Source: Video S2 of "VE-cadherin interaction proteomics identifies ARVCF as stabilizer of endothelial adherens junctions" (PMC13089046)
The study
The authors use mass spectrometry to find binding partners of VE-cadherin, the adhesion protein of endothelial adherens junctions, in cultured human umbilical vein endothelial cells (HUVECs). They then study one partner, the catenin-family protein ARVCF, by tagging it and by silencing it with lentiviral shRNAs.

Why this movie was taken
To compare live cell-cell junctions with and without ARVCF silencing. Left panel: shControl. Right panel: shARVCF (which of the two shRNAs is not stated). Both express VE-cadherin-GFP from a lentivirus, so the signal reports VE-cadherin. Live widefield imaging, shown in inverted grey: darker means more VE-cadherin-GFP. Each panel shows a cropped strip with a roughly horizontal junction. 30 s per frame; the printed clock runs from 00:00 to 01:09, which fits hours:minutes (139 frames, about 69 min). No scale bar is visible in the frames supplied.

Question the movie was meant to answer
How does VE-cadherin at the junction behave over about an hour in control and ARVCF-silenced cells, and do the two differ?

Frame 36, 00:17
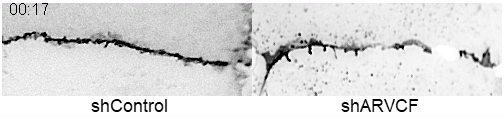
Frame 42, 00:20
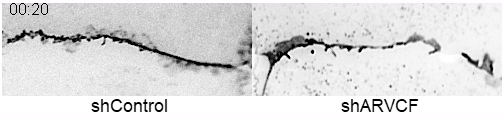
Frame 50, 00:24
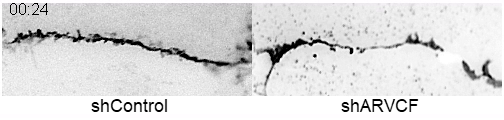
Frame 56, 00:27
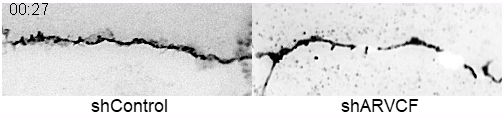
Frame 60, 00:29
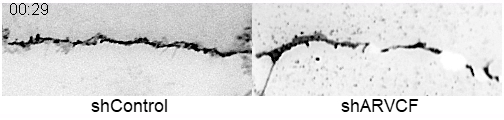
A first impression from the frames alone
A broad VE-cadherin overlap forms three times at nearly the same stretch, about 20 minutes apart. Seen: an arched or diffuse VE-cadherin patch occupies this stretch at about 00:17–00:24, a dome at 00:37–00:47 and another dome at 01:00–01:06. Each lies on the upper cell's side, has similar width, and condenses into peaks or a dense line before the next. Established: junctional lamellipodia in endothelium form where VE-cadherin is sparse and retract as it clusters. Inference: this edge may be a local protrusive hot spot with a refractory period, so repair would be cyclic and spatially remembered, not random. Three events on one junction cannot prove periodicity, and position is judged in the image frame while the cells move.

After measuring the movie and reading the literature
One junction spot makes three cell overlaps
At the single ARVCF-silenced endothelial border filmed, one stretch formed a broad overlap three times about 20 minutes apart, each time after local VE-cadherin had run down; this repeat behaviour is already known for endothelial junctions, and the film cannot say whether ARVCF loss causes it.

What cannot be tested comes first. There is one silenced border and one control border, no actin or Rac1 reporter, and no other film of silenced cells. Cause, refractory period and spatial memory stay open.

What is seen is clear. On 1 of 1 silenced border, one stretch throws out a broad, pale VE-cadherin sheet three times in 69 minutes, starting near frames 36, 76 and 119, 20 and 21 minutes apart, always on the upper side. The first is weakest, an arch that becomes two lobes. The second is a tall dome that keeps the old line at its base, darkens and collapses into spikes and a dense line. The third repeats this. Thickness and darkness above the line show the same three peaks.

The left edge stays within about 2 pixels. A dark tooth at the site drifts about 12 pixels between frames 67 and 131, small beside patches 35-57 pixels wide, so events 2 and 3 largely share a stretch. Event 1 is less secure. A dot in the lower cell, farther left, moved 39 pixels, so a different choice of landmark weakens the match.

VE-cadherin at the site runs down before each sheet and rises two- to threefold as it forms and compacts. Junction-associated intermittent lamellipodia are known to form where VE-cadherin is low, lay down a plaque, cluster it on retraction, and repeat. But low VE-cadherin is not enough: the stretch to the left was similar or lower and made no tall dome, and starting levels differed among events. The shape suggests that the lower cell protrudes, but labels cannot tell the cells apart.

Several measurements speak against a special local clock. Three events were chosen after looking; chance recurrence among 5-10 events is 4-34%, and equal spacing alone has p=0.06. The adjacent segment rises with the site (r=0.53), as cell-wide bursts would. A second hump on the same border also repeats. The control border has recurrent patches in 6 of 10 bins, smaller and irregular, so recurrence cannot be attributed to ARVCF loss.

The paper reports repeated cycles of junction formation and breakdown; Fig 5C shows the first two patches and stops before the third. The nearest result, in zebrafish, already reports repeated protrusion at the same junctional site at regular intervals; gap/JAIL cycling is known in HUVEC. What is left is one well-measured example with larger, slower sheets. That ARVCF loss lengthens the cycle by failing to retain compacted VE-cadherin is a possibility only.

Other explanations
1. Cell-wide protrusive bursts (about 30%, may coexist). FOR: gaps elsewhere close and other patches grow around frames 33-38 and 77-90; correlation with x115-150 r=0.53 (circular-shift p=0.018). Weaker: x90-115 r=0.40 (p=0.10), x205-245 r=0.35 (p=0.13). AGAINST: left regions r=-0.06 and -0.30.
2. Mechanical or geometric permissive segment (about 30%, may coexist). FOR: the second gap adjoins the site in events 1 and 2. AGAINST: event 3 starts from a continuous line, and the left gap opens only afterwards.
3. Chance recurrence of irregular JAIL (about 30%). FOR: three events picked after viewing; 4-34% chance; control bins recur irregularly, e.g. above x83-106 at frames 33-49, 53-57, 64-71 and 109-139, the last partly shading. AGAINST: constant left edge, similar intervals.
4. Different membrane sites passing a fixed image position (about 20%). FOR: lower-cell dot moves 39 px. AGAINST: the local tooth moves only about 12 px and lower-cell windows beneath the site about 10 px between events, less than the 35-57 px patches.
5. Focus, drift, bleaching or encoding artefact (<2%): patches are local and slow, with neighbouring line in view.

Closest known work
Nearest: PMC6119192 (opened; Paatero 2018), zebrafish: "at the same junctional site, protrusions were generated repeatedly within regular intervals"; autocorrelation; Rac1 inhibition reduces periodicity. Same: recurrence, site, rhythm, VE-cadherin-filled sheet and new junction. Differs: in vivo, F-actin kymographs, median duration 6 min.
PMC5738342 (opened; Cao 2017): JAIL form at reduced VE-cadherin, plaques cluster on retraction, "this process iterated until high levels of VE-cadherin concentration were attained". Same sequence; no mapped site or 20 min interval in passages read.
PMC12454053 (opened): gap/JAIL cycles in HUVEC under TNF-alpha; VE-cadherin overexpression blocks them, whereas these cells overexpress VE-cadherin-GFP and still cycle.
PMC7815704 (opened): review; JAIL 1-5 um, about 5 min, irregular in time and space.
PMC4320108 (opened): HUVEC local lamellipodia, gap filling.
PMC8437435 (opened): Rac1-linked junctional protrusions as exit hotspots.
LEFT AS NEW: one example, in ARVCF-silenced HUVEC, of larger sheets at about 20 min spacing with a measured VE-cadherin run-down and refill.

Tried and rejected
Control thickness kymograph: saturated on noisy background, replaced by background-corrected bands; the late right end of the control above-line map is contaminated by a neighbouring junction and shading. Automatic event detection merged events 2 and 3 and missed event 1, so it was not used for counts. Scripts in checks failed with errors and were rerun. Texture tracking disagrees between windows, so the local tooth was preferred. Rejected: artefact; a fixed VE-cadherin threshold as sufficient trigger; attribution of recurrence itself to ARVCF loss.

